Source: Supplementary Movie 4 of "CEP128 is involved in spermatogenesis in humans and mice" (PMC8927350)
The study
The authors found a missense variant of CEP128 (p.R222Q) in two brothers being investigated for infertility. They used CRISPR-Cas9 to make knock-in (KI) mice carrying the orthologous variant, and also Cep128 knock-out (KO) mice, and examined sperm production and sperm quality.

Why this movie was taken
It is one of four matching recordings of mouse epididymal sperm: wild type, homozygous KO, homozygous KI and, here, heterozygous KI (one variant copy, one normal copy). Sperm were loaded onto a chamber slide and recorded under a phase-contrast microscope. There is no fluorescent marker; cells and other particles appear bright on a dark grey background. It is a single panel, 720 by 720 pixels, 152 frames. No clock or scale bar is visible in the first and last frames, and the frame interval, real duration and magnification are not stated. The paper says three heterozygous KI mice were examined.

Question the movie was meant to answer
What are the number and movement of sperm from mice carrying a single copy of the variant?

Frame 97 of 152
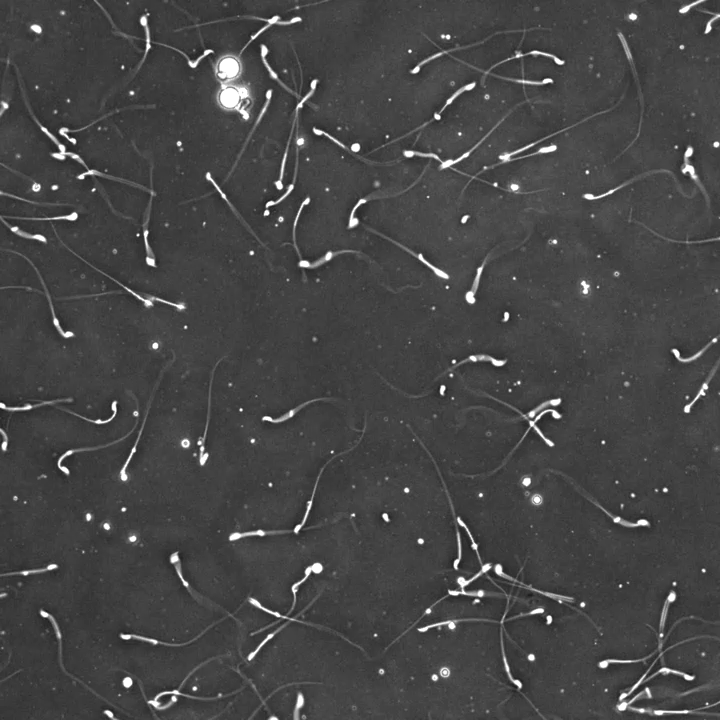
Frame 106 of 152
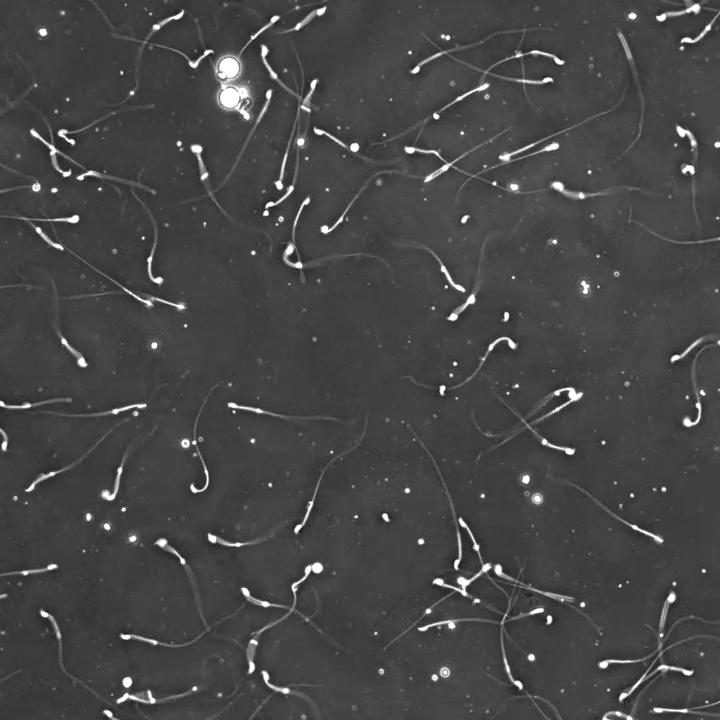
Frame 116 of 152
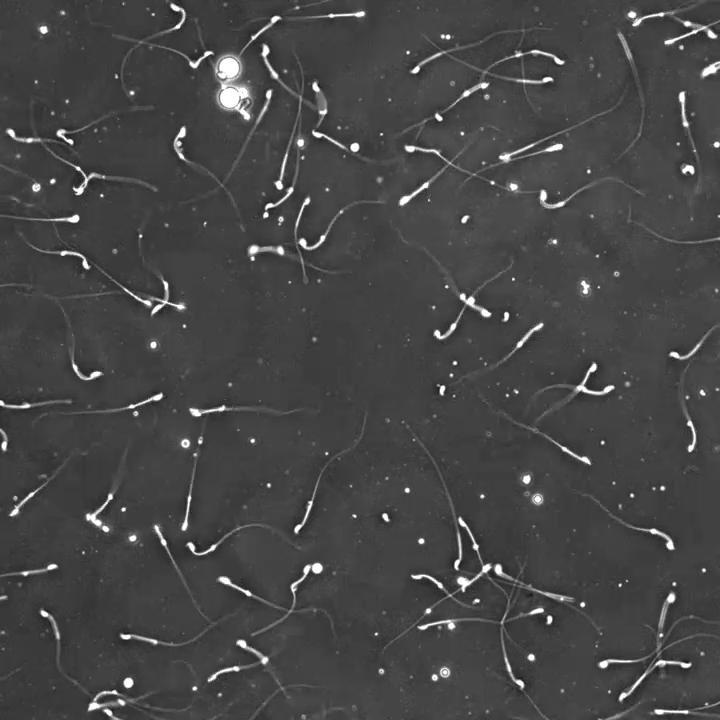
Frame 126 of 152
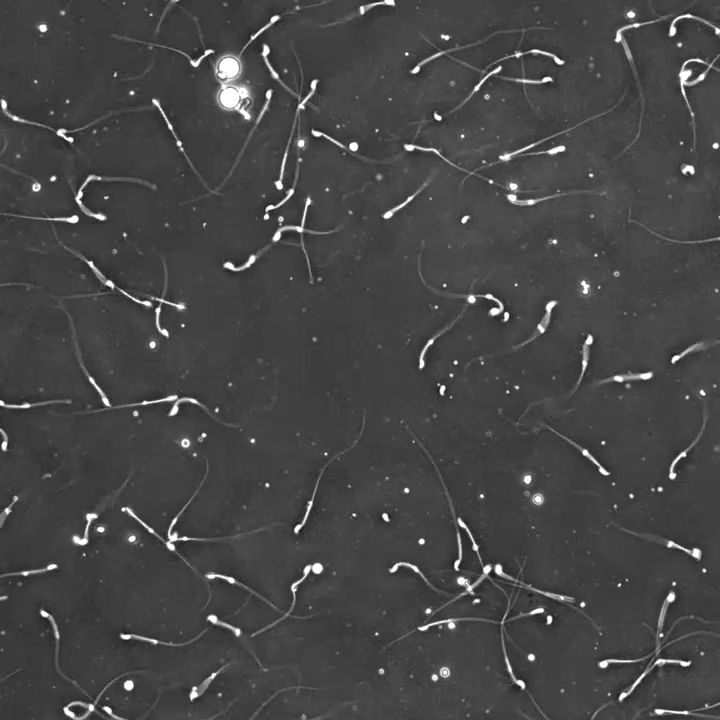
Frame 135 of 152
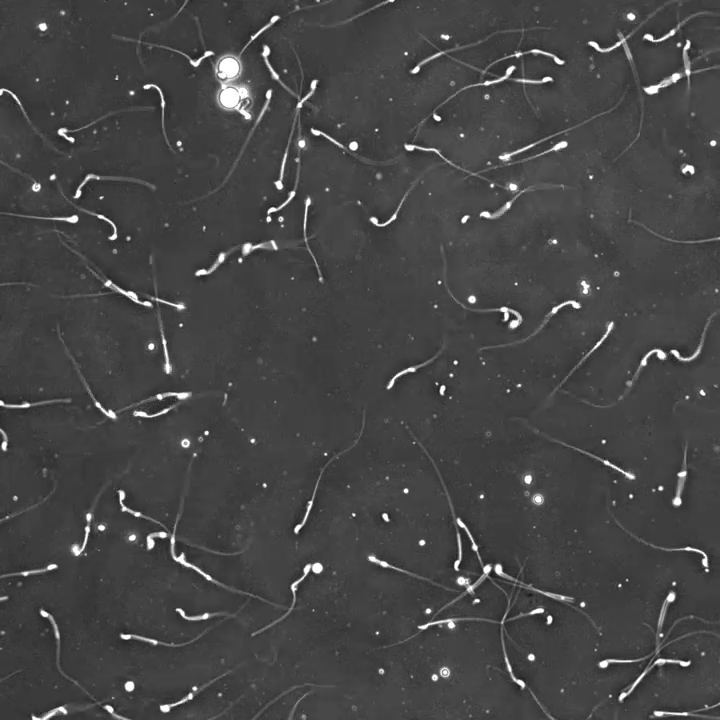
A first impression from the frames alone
Two sperm swim in single file at matched speed for about 55 frames. The notes treat this as a chance crossing. In the sheets, the follower's head stays about 0.4 to 0.5 of a cell length behind the leader's from frame 97 to 152. It sits over the leader's tail while both necks keep bending separately. The two heads cover nearly the same distance, within about a tenth by eye. Other encounters in the movie usually cross and separate. Possible causes are head-to-tail sticking, fluid coupling, a shared track along the glass, or simply equal speeds. Cell-to-cell attachment is known in mouse sperm, but its role here is a guess.

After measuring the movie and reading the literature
Two sperm briefly line up by chance
In one pair out of the dozens of sperm in this movie, one mouse sperm came in from the side, trailed another for about 40 frames and slowly dropped back, as often as chance and ordinary similar speeds would predict.

Mouse sperm in a shallow chamber swim fairly straight and often cross. The first reader picked one pair that seemed to travel in single file for 55 frames at one speed, and asked whether they were stuck, coupled by fluid, on a shared track or simply equal.

The cells are real, and for part of the time one trails over the other's tail while both necks bend separately. Duration and matched speed are overstated. At frame 97 the follower is 61 px to the side of the leader's path, nearly half a cell length. It slants in, is 18 px off at frame 117 and on the path only from about 137. A single-file criterion holds from frame 110-114, about 40 frames. The apparently constant gap averages a closing phase (-1.1 px per frame) and an opening one (+0.5, then +0.9); at the end the leader swims at 3.4 px per frame and the follower at 2.6.

Is this more than chance? I tested it two ways after removing duplicate tracks. In 228 of 536 same-direction pair-windows, two sperm differ in speed by no more than this pair's drift of about 17 px. When all 84 tracks are given random start times on their own routes, files are at least as common as in the real movie in 175 of 200 trials, and one lasting 39 frames or more appears in 139 of 200. This null is generous, since pieces of one cell's route can follow each other, but it shows no excess. Another short file at upper left ended when its leader met a stuck sperm. Wild type showed none under a partly sensitive search; the mutant movies hardly contain moving cells.

The beat speaks against a purely chance reading. Both cells beat about every 4.5 frames and are more phase-coherent than automated distant pairs (0 of 190 as high), and a permutation gives P of 0.01-0.04. But coherence is equally high before the file forms, the phase shifts about 90 degrees within it, and time-shifted copies reach similar values. Weak coupling is possible and untested with equally clean controls.

The follower slows as it crosses a stationary sperm and the leader's tail; a bump is my inference.

The parts of the paper read and viewed, including the heterozygous figure and CASA table, do not mention following. Attached mouse duos and brief bull pairings are in print. I judge this one pair an ordinary chance alignment, about 88% likely; nothing links it to the variant.

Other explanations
1. Head-to-tail sticking, about 2%. Against: the gap ranges 43-69 px within 117-152 and grows; sideways approach first; no fixed contact point seen. Limit: head/neck tracks of one cell, a tied reference, mostly drift 1-17 px, overlapping free pairs, so drift alone cannot exclude a loose tether.

2. Fluid or contact coupling of the beats, about 8%. For: equal frequency; phase-locking value 0.71 over 117-152; 0 of 190 distant windows and 0 of 17 frequency-matched ones reach 0.65; phase-step permutation P 0.01-0.04. Against: coherence is as high before the file (0.76); the phase shifts within it; time-shifted copies reach 0.70 and an earlier shift null has a 95th percentile of 0.72; null tracks are automated and probably noisier; one post hoc pair. A null from equally clean hand tracks was not made.

3. Shared route on the glass or between stuck cells, about 2% as main cause. For: tracks repeat along some diagonals and a third sperm comes along a similar route 100-150 px behind. Against: the follower joined from the side. Route re-use was not tested; the re-timing null keeps routes fixed, so it tests timing only.

4. Tracking or splice artefact: no duplicated frames; codec steps every 12 frames do not create the pair.

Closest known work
Nearest opened: PMC4354980 (Babcock 2014; passages): mouse epididymal sperm; transient attachments, with duos and trios joined usually at the head. Same: sperm moving together. Differs: attached at heads; here one trails the other's tail with no attachment shown.

PMC5466690 (opened, passages): bull sperm; transient pairings rare in Newtonian fluid, clusters in viscoelastic fluid. Same: brief unbound association at similar speed. Differs: species, fluid.

PMC4113993 (abstract only): hydrodynamic flagellar synchrony in Volvox. PMC5908526 (abstract only): simulated sperm suspensions. PMC8471468, PMC4123693 (not opened): Peromyscus aggregates.

Left as new: nothing established.

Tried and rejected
First pair search (sigma 8) found no runs and missed the known pair; its null is discarded. The revised search finds part of it.

The first speed null (47% within 20 px) contained head/neck duplicates and was replaced by the deduplicated one. Apparent rigid pairs about 20 px apart in a check are those duplicates.

Seeded auto-tracks of the follower jump between head and neck, so the pair was read frame by frame.

The phase null from position wobble was noisy; a head-neck axis measure agreeing with manual angles (r = 0.99, 0.98) replaced it. Phase locking remains unproven.

